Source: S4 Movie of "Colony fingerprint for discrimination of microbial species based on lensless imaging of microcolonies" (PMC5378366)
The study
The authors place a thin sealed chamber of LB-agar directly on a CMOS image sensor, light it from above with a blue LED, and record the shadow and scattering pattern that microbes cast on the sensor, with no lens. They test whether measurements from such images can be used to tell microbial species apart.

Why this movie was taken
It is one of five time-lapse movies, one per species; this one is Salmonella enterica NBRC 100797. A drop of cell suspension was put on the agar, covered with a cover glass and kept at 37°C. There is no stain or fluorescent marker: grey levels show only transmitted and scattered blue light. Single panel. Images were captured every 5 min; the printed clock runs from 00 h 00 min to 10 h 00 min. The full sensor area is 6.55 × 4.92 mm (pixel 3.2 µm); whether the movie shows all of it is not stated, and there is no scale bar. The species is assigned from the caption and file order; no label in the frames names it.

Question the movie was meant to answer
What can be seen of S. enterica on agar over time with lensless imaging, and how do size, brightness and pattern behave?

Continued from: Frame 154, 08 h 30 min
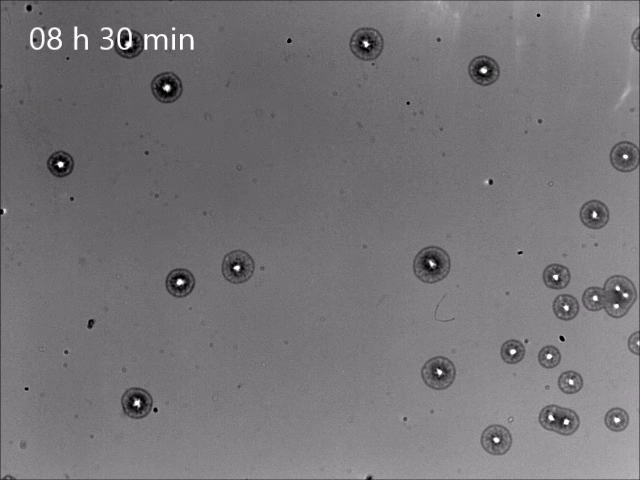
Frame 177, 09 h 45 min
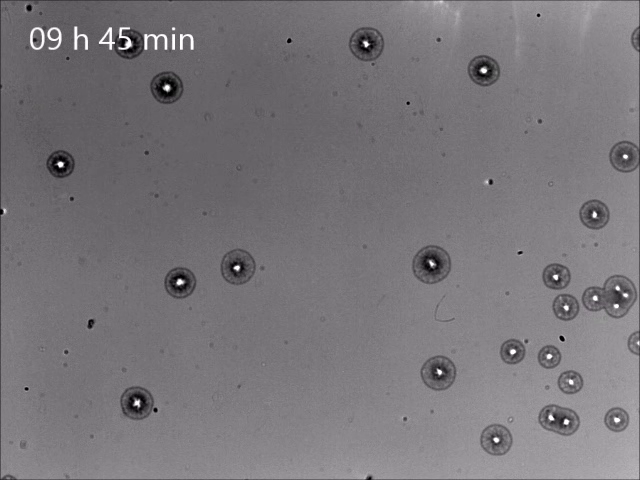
The *Salmonella* colonies have nearly stopped expanding. Over 75 minutes, isolated colonies on the left widen by only about 2-6%, and crowded lower-right colonies by roughly 1-3%, close to the measuring limit. Most of this comes early: after about 9 h 05 min the edges hardly move.

Because isolated colonies now stop too, well under an hour after the crowded ones, local competition alone no longer suffices. Oxygen and small nutrients can diffuse several millimetres within hours, so the whole sealed chamber probably approaches a shared limit: depleted oxygen or preferred nutrients, or accumulated fermentation acids. Cells probably enter stationary phase, in which *Salmonella* is known to divide little but stay intact. The dark cores of some isolated colonies deepen slightly, so growth in height may outlast spreading there; the crowded singles show no such change.

Outlines neither fade nor break up, giving no sign of widespread lysis or dispersal. The joined group of four keeps its single outline, and the lower-right singles remain pale, so darkness is not simply a matter of age.

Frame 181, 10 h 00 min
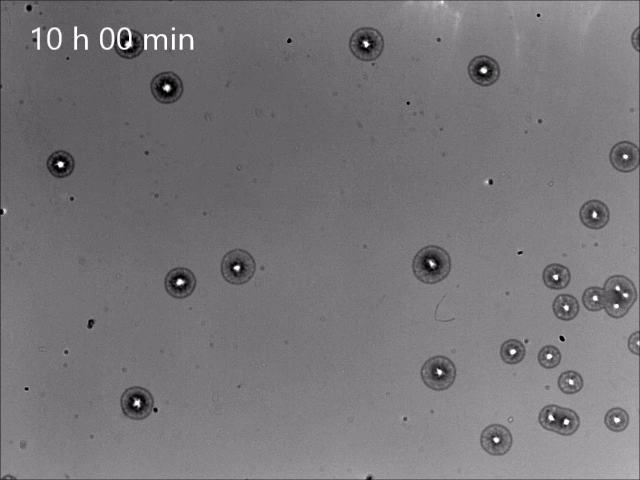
The *Salmonella* colonies show no measurable expansion in the last fifteen minutes. Their early growth rate would have widened them by about 12-19%, so that phase is clearly over. The pace from the last note, however, predicts only about 1% or less, below one movie pixel, so slow creep cannot be ruled out. Outlines, bright centres and dark cores hold steady, with no sign of widespread lysis, dispersal or late founding, and the joined group of four keeps one outline with four centres.

Colonies end at different sizes, roughly 0.26-0.42 mm wide if the movie shows the whole sensor, the largest being the one that grew from two merged founders. Because small and large ones have stopped within about an hour of each other, a shared chamber limit is likelier than a fixed maximum colony size. Stationary phase remains an inference: these shadows cannot distinguish resting cells from dead but intact ones, or from slow division balanced by loss. The paler lower-right colonies show that size and darkness vary even within one species and at one age.

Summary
*Salmonella* founders, too small to see, divide on nutrient agar and keep their daughters packed into mounds that bend and scatter light. Until about 2 h no growth can be detected; lag and hidden division probably both contribute. Faint average brightening at the founding points appears by 2 h 10 min, the first spots can be picked out by about 2 h 20 min, most by 2 h 30 min and all by about 2 h 55 min, as bright spots with dark rims. Between 4 h 30 and 5 h 45 min, outlines widen about 1.6-1.7-fold while the edges speed up. From about 5 h 45 to 7 h 35 min isolated edges advance at a nearly steady 30-35 µm per hour (if the whole sensor is shown), as expected of a pushing outer fringe, while close neighbours meet and join. Crowded colonies lag from about 6 h and brake before isolated ones, suggesting shared depletion of nutrients or oxygen, or acid build-up. By about 9 h 05 min nearly all have stopped widening, probably because the whole sealed chamber nears a limit and cells enter stationary phase. No widespread lysis or dispersal is visible.

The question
This movie answers it partly. Size is clear: colonies are absent at 1 h 40 min, compact spots at 3 h 35 min, broad discs at 7 h 35 min and nearly static at 10 h, about 0.26-0.42 mm wide if the whole sensor is shown. Pattern is also clear: a bright spot gains mottled rings and a dark rim, then often a dark core inside a paler margin. Brightness is less simple: the centre rises until it reaches the display's ceiling while the surrounding zone darkens, more on the sparse left side than on the crowded right. Cell number, thickness and viability cannot be read. One species in one chamber cannot show which features distinguish *S. enterica*; in the study's *E. coli* movie, colonies are irregular patches and then dark-centred discs without the single bright centre, so that feature is a candidate.

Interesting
1. Crowded lower-right colonies stop earlier and remain smaller. Shared depletion or acid could limit them, and the link with crowding survives allowing for left-right position. Fairly sure for width. They are also paler, but roomy colonies on the same side are pale too, so uneven illumination or chamber gap may explain that. Test by varying founder density, rotating the chamber, and measuring oxygen, pH and colony height.

2. When colonies meet, their dark rims form a double line that fades within about half an hour, first in the trio and the lower-right pair and then where the fourth colony joins the trio (line gone by about 8 h 00 min), yet every bright centre persists. Only the closest pair, which met earliest, fuses into one irregular centre and becomes the largest colony. Centres may record where founders began, unless they meet while still small. Fairly sure of the pattern, less of its cause. Test with differently labelled founders and confocal imaging.

3. Colonies that brighten earliest are clearly wider at 5 h 45 min, and the link weakens but remains at 10 h. Founder lag, clump size or growth rate could therefore leave a lasting mark: the late outlier at far left ends small despite having space, although another late colony left of centre ends among the largest. Moderately sure; local agar conditions also fit. Test by tracking single founders microscopically, then comparing lag with final width.

